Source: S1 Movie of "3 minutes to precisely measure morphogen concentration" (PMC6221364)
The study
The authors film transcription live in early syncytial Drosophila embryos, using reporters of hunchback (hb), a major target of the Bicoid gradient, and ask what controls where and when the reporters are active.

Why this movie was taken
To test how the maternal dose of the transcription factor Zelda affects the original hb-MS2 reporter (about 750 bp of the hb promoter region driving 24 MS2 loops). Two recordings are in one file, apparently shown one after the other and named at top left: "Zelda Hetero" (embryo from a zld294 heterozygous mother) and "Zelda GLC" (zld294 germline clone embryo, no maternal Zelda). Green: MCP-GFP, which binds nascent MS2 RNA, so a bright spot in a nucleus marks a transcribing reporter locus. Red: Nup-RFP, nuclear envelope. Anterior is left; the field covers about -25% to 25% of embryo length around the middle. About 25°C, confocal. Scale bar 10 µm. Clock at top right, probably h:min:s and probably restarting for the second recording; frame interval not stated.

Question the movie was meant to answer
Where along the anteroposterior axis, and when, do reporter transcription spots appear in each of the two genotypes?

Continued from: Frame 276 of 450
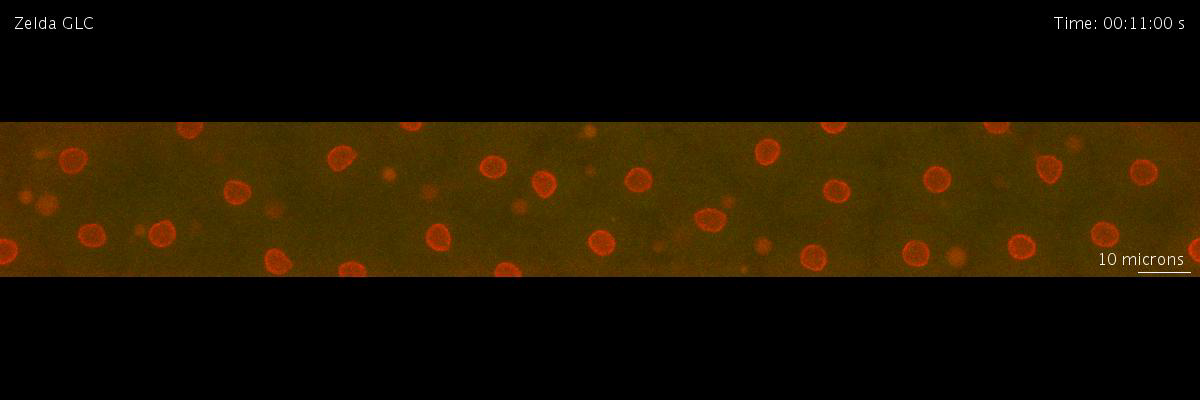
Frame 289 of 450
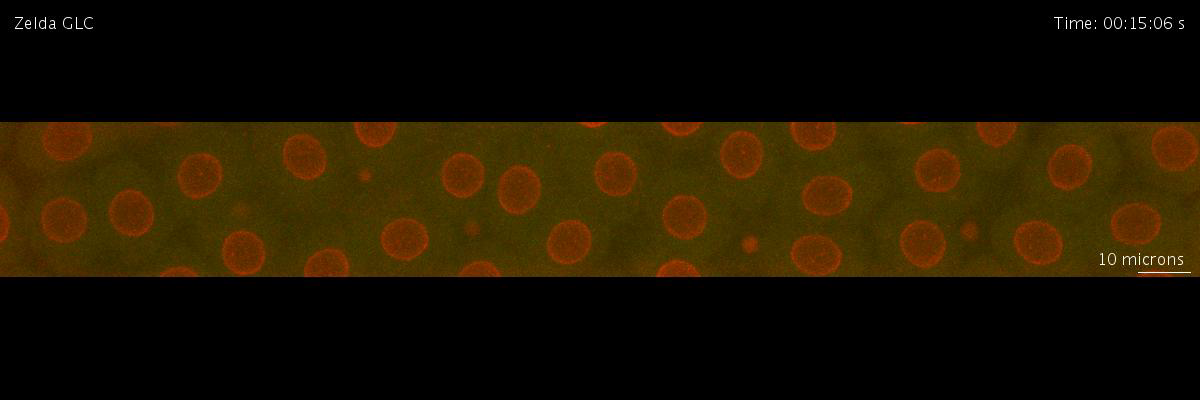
The zld germline clone embryo is well into its probable cycle 11 interphase, and still no nucleus shows an MCP-GFP spot, even at the anterior end. Its nuclei have been rimmed for over four minutes. In its matching cycle the half-dose embryo showed its first spots little more than three minutes after envelopes re-formed and about seven within another minute. This is the first hint of a delayed or weaker hb response without Zelda, though such early spots are sparse and this embryo may simply run a little slower.

Nuclear import itself looks normal: nuclei grow from about 5 to 7.5 µm by 13:13, then slowly to 8–9 µm, as their Nup-RFP rims dim.

The nuclear layer keeps relaxing after mitosis. Anterior nuclei move about 7 µm anteriorly and the most posterior about 6 µm posteriorly, stretching the layer along the axis. Several yolk bodies also fade, probably sinking inward, while diffuse MCP-GFP gathers in haloes around nuclei, perhaps marking each nucleus's cytoplasmic island.

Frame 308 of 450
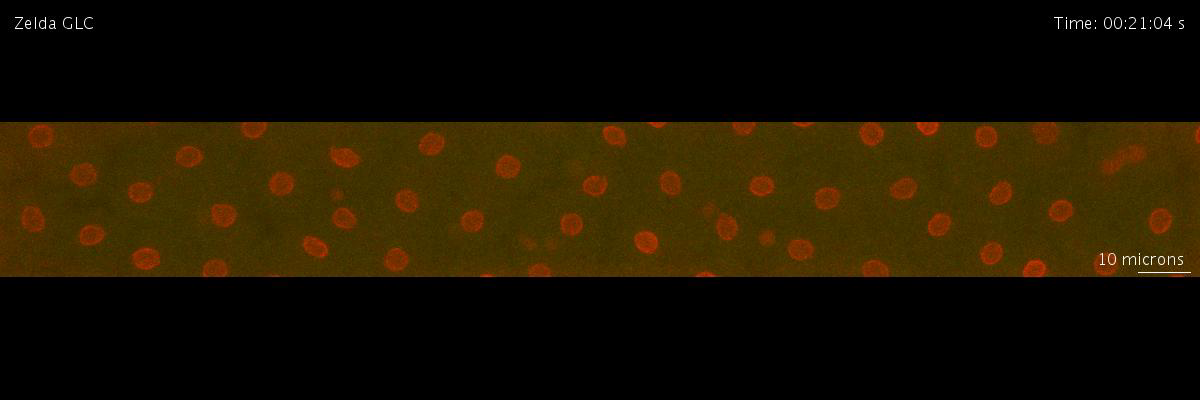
The germline clone embryo has ended its probable cycle 11 and rebuilt daughter nuclei, after a single anterior nucleus fired the hb reporter weakly. Its MCP-GFP spot appears at 16:40, more than six minutes after envelopes re-formed, and stays inside the same nucleus until 17:18 as the rims dissolve. The half-dose embryo had up to nine spots in this cycle, starting about three minutes after re-formation. Without maternal Zelda, Bicoid can thus already activate the promoter, but later and far less often.

Nup-RFP rims dissolve by 16:59, after about six and a half minutes of interphase. The nuclear regions contract into ovals, then stretch quickly to roughly 13 µm by 20:08, probably in anaphase. By 21:04 most daughters are rimmed and 4–5 µm across, roughly doubling nuclear number. Rims fade and sisters separate first near both ends of the strip, so the mitotic wave runs inward, as in other work where waves start at the poles (PMC3616919). One posterior figure lags, its two halves still joined at 21:04, and is probably failing to separate.

The layer repeats its contraction: anterior nuclei shift about 10 µm posteriorly as rims vanish, posterior ones barely move, strengthening the link to the mitotic cycle.

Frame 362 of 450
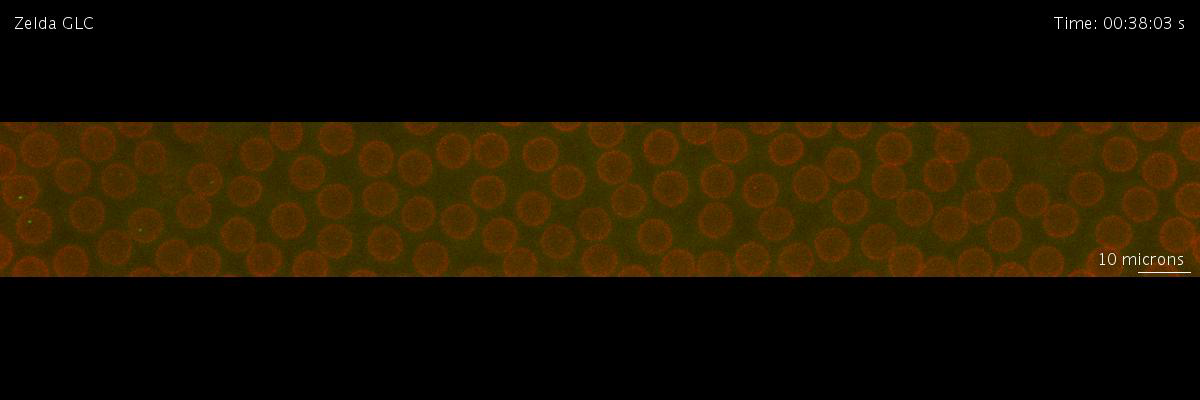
The hb reporter is now firing without maternal Zelda, but in only a few nuclei. In probable cycle 12 the nuclei grew from about 4.5 to 8–9 µm and stayed silent until about 25:10–26:10, some five minutes after envelopes re-formed. A few anterior MCP-GFP spots then appeared, never more than about four at once, including one about a third of the way along the strip at 28:56–29:34. Bright points inside several posterior nuclei at 26:44 are mainly Nup-RFP, perhaps envelope folds, so they are not reporter activity.

After division, nuclei are rimmed and silent at 35:13, in probable cycle 13. By 38:03 three or four show small spots, all in the anterior eighth of the strip. The half-dose embryo had filled most of its anterior half at a similar age. Bicoid therefore activates this promoter less often without maternal Zelda, and mainly where Bicoid is highest. Cycle 12 interphase lasted about nine minutes against seven, so lack of time does not readily explain the weak response.

Division is also faltering. The joined posterior figure never split; it became one dim, elongated nucleus that fades from the layer, as do two misshapen anterior nuclei, probably sinking inward after failed division.

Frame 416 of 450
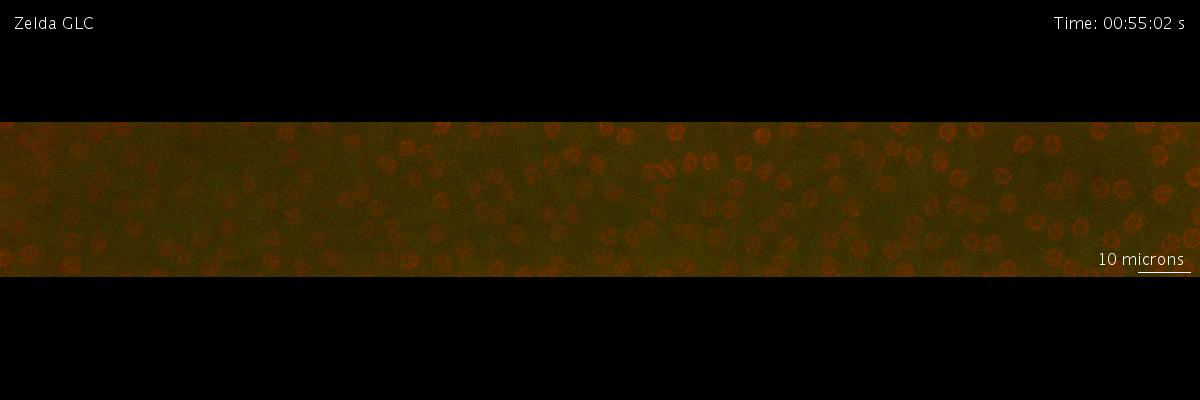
Without maternal Zelda, hb firing recovers only partly, even with a longer interphase. Compact MCP-GFP spots reach about a third of the way along the strip by 42:27 and number roughly a dozen at 49:23, but never spread farther, and many nuclei there remain silent. The half-dose embryo filled most of its anterior half and reached just past the middle. Rimmed nuclei persist for about 17 minutes here, against 13, and the front stands still for the last eight, so time alone is probably not limiting; Bicoid likely needs a higher concentration without Zelda. In other zld germline clones hb promoter activity also stopped near 40% of embryo length, with onset later at more posterior positions (PMC7738189), so a delay may contribute.

The softer foci appearing along the whole axis from about 42:00 should not be counted as hb activity. They largely vanish by 49:23–50:00 while compact anterior spots persist, favouring nucleoli that disassemble as mitosis approaches.

Rims dissolve around 50:30. New envelopes re-form first at the posterior end, about 54:24, and last at the anterior, so this mitotic wave runs posterior to anterior. By 55:02 small, silent, denser daughters probably begin cycle 14. Gaps remain where faltering nuclei left the layer.

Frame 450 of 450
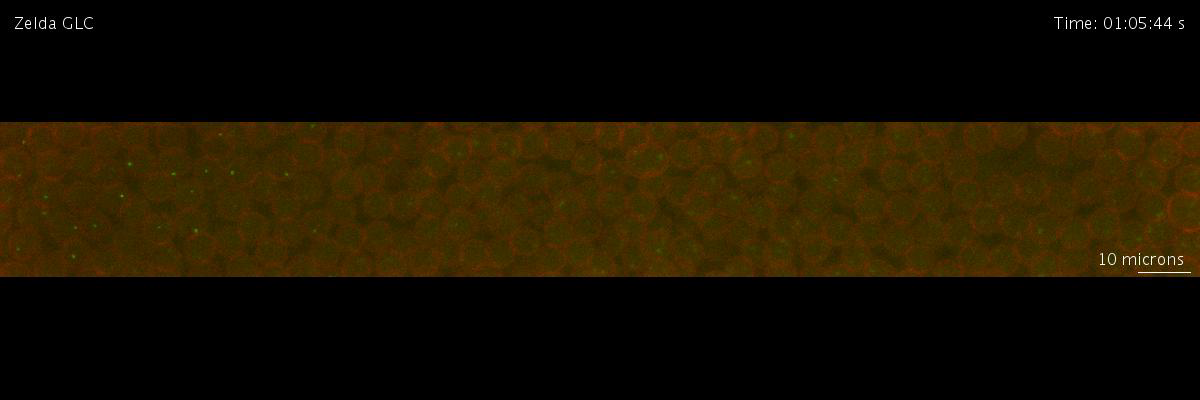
The zld germline clone embryo resumes hb firing in this interphase, probably cycle 14, but only anteriorly. Nuclei swell from about 3.5 to 6.5 µm, fastest before 58:30, and stay silent until the first compact MCP-GFP spots appear at about 59:30–59:45 near the anterior end. By 1:05:44 there are perhaps 15–20 spots, nearly all in the anterior quarter or so, many nuclei there still lacking one. Half-dose spots reached about mid-embryo, with some sixty at a comparable age, so without Zelda Bicoid probably needs a higher concentration to activate this promoter. With one embryo each, that remains provisional.

The first spots come about four and a half minutes after the anterior envelopes re-formed, against three and a half to four in the half-dose embryo. That small gap is no larger than this embryo's generally slower pace, so the first onset is not clearly delayed; the frequency and reach of firing are what fall short.

Soft, faint foci return along the axis near the end, about nine minutes after re-formation as in cycle 13, and probably mark nucleoli. One posterior nucleus about 8 µm across, oversized since 56:55, may have failed to divide.

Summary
Syncytial nuclei divide nearly together and read the Bicoid gradient afresh in each interphase, because mitosis halts transcription and erases the MCP-GFP spots. Cycle numbers are inferred from nuclear density and successive divisions. In the half-dose embryo, two anterior nuclei fired faintly at the end of probable cycle 10 (4:24–5:02) and up to nine nuclei in cycle 11 (from about 11:30). About 18 fired in cycle 12 (from 20:07), and nearly all anterior nuclei in cycle 13 (from 30:30). Spots disappeared as the Nup-RFP rims dissolved, returned in cycle 14 at 47:10, peaked around 50:00, then dimmed and drew back from mid-embryo without any mitosis, persisting until 1:02:35.

The germline clone embryo also divided, but was silent in cycle 10 and had one weakly firing nucleus in cycle 11 (16:40–17:18). No more than about four nuclei fired at once in cycle 12 (from about 25:10–26:10). In a long cycle 13 three or four had spots at 38:03 and roughly a dozen by 49:23. In cycle 14, onset near 59:30 grew to perhaps 15–20 anterior spots by 1:05:44. Without maternal Zelda, Bicoid can therefore still activate the promoter, but probably less often and at higher concentration.

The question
Largely answered for this pair. Half-dose spots filled most of the anterior half, reaching slightly past mid-embryo in cycles 12–13 and about mid-embryo in early cycle 14, with rare single spots farther back. Germline clone spots stayed within roughly the anterior third in cycles 12–13 and quarter in cycle 14, with many nuclei silent. This matches other zld294 germline clones, where hb promoter activity ended near 40% of embryo length and the Bicoid gradient was little changed (PMC7738189); synthetic reporters likewise show Zelda lowering the Bicoid threshold (PMC8975551). First spots came three to four minutes after envelopes re-formed at half dose, against about six and five minutes in germline clone cycles 11 and 12, but only about four to four and a half in cycles 13 and 14. One embryo per genotype, unmatched clocks and possible missed weak spots limit precision. The study also films a reporter named hb-MS2ΔZelda, so this original reporter presumably carries Zelda sites removed from that one; its Zelda dependence may exceed that of hb itself.

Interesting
1. The germline clone cycles more slowly and loses nuclei. Its cycle 13 interphase lasted about 17 minutes against 13, but its mitoses and earlier interphases were mostly also about 15–25% longer, so temperature or embryo variation may explain part. One posterior nucleus failed to separate after cycle 11, misshapen nuclei faded from the layer leaving gaps, and an oversized nucleus followed. Abnormal nuclear size and shape are known in these clones (PMC7738189). Moderate confidence in the defects, low in the cause. Film more embryos with histone-RFP at controlled temperature, with and without Chk1.

2. At three successive mitotic entries the germline clone's nuclear layer compressed along the axis by roughly 7–11 µm, then relaxed. The half-dose layer shifted posteriorly each time by about 2–8 µm with little compression. Cell-cycle-coupled cortical contraction is likely; moderate confidence. Image myosin alongside a Cdk1 sensor, and inhibit Rho kinase.

3. Soft MCP-GFP foci, about 0.8 µm wide against 0.5 µm for reporter spots, appear along the whole axis about 8–11 minutes into cycles 13 and 14 in both embryos and vanish before mitosis 13. The study's wild-type hb-MS2ΔZelda movie shows them too. Nucleoli appear about eight minutes into cycle 13 in other work (PMC10571612), so nucleoli are the likely identity; moderate confidence. They could inflate spot counts. Image MCP-GFP without the MS2 reporter, with a fibrillarin marker.

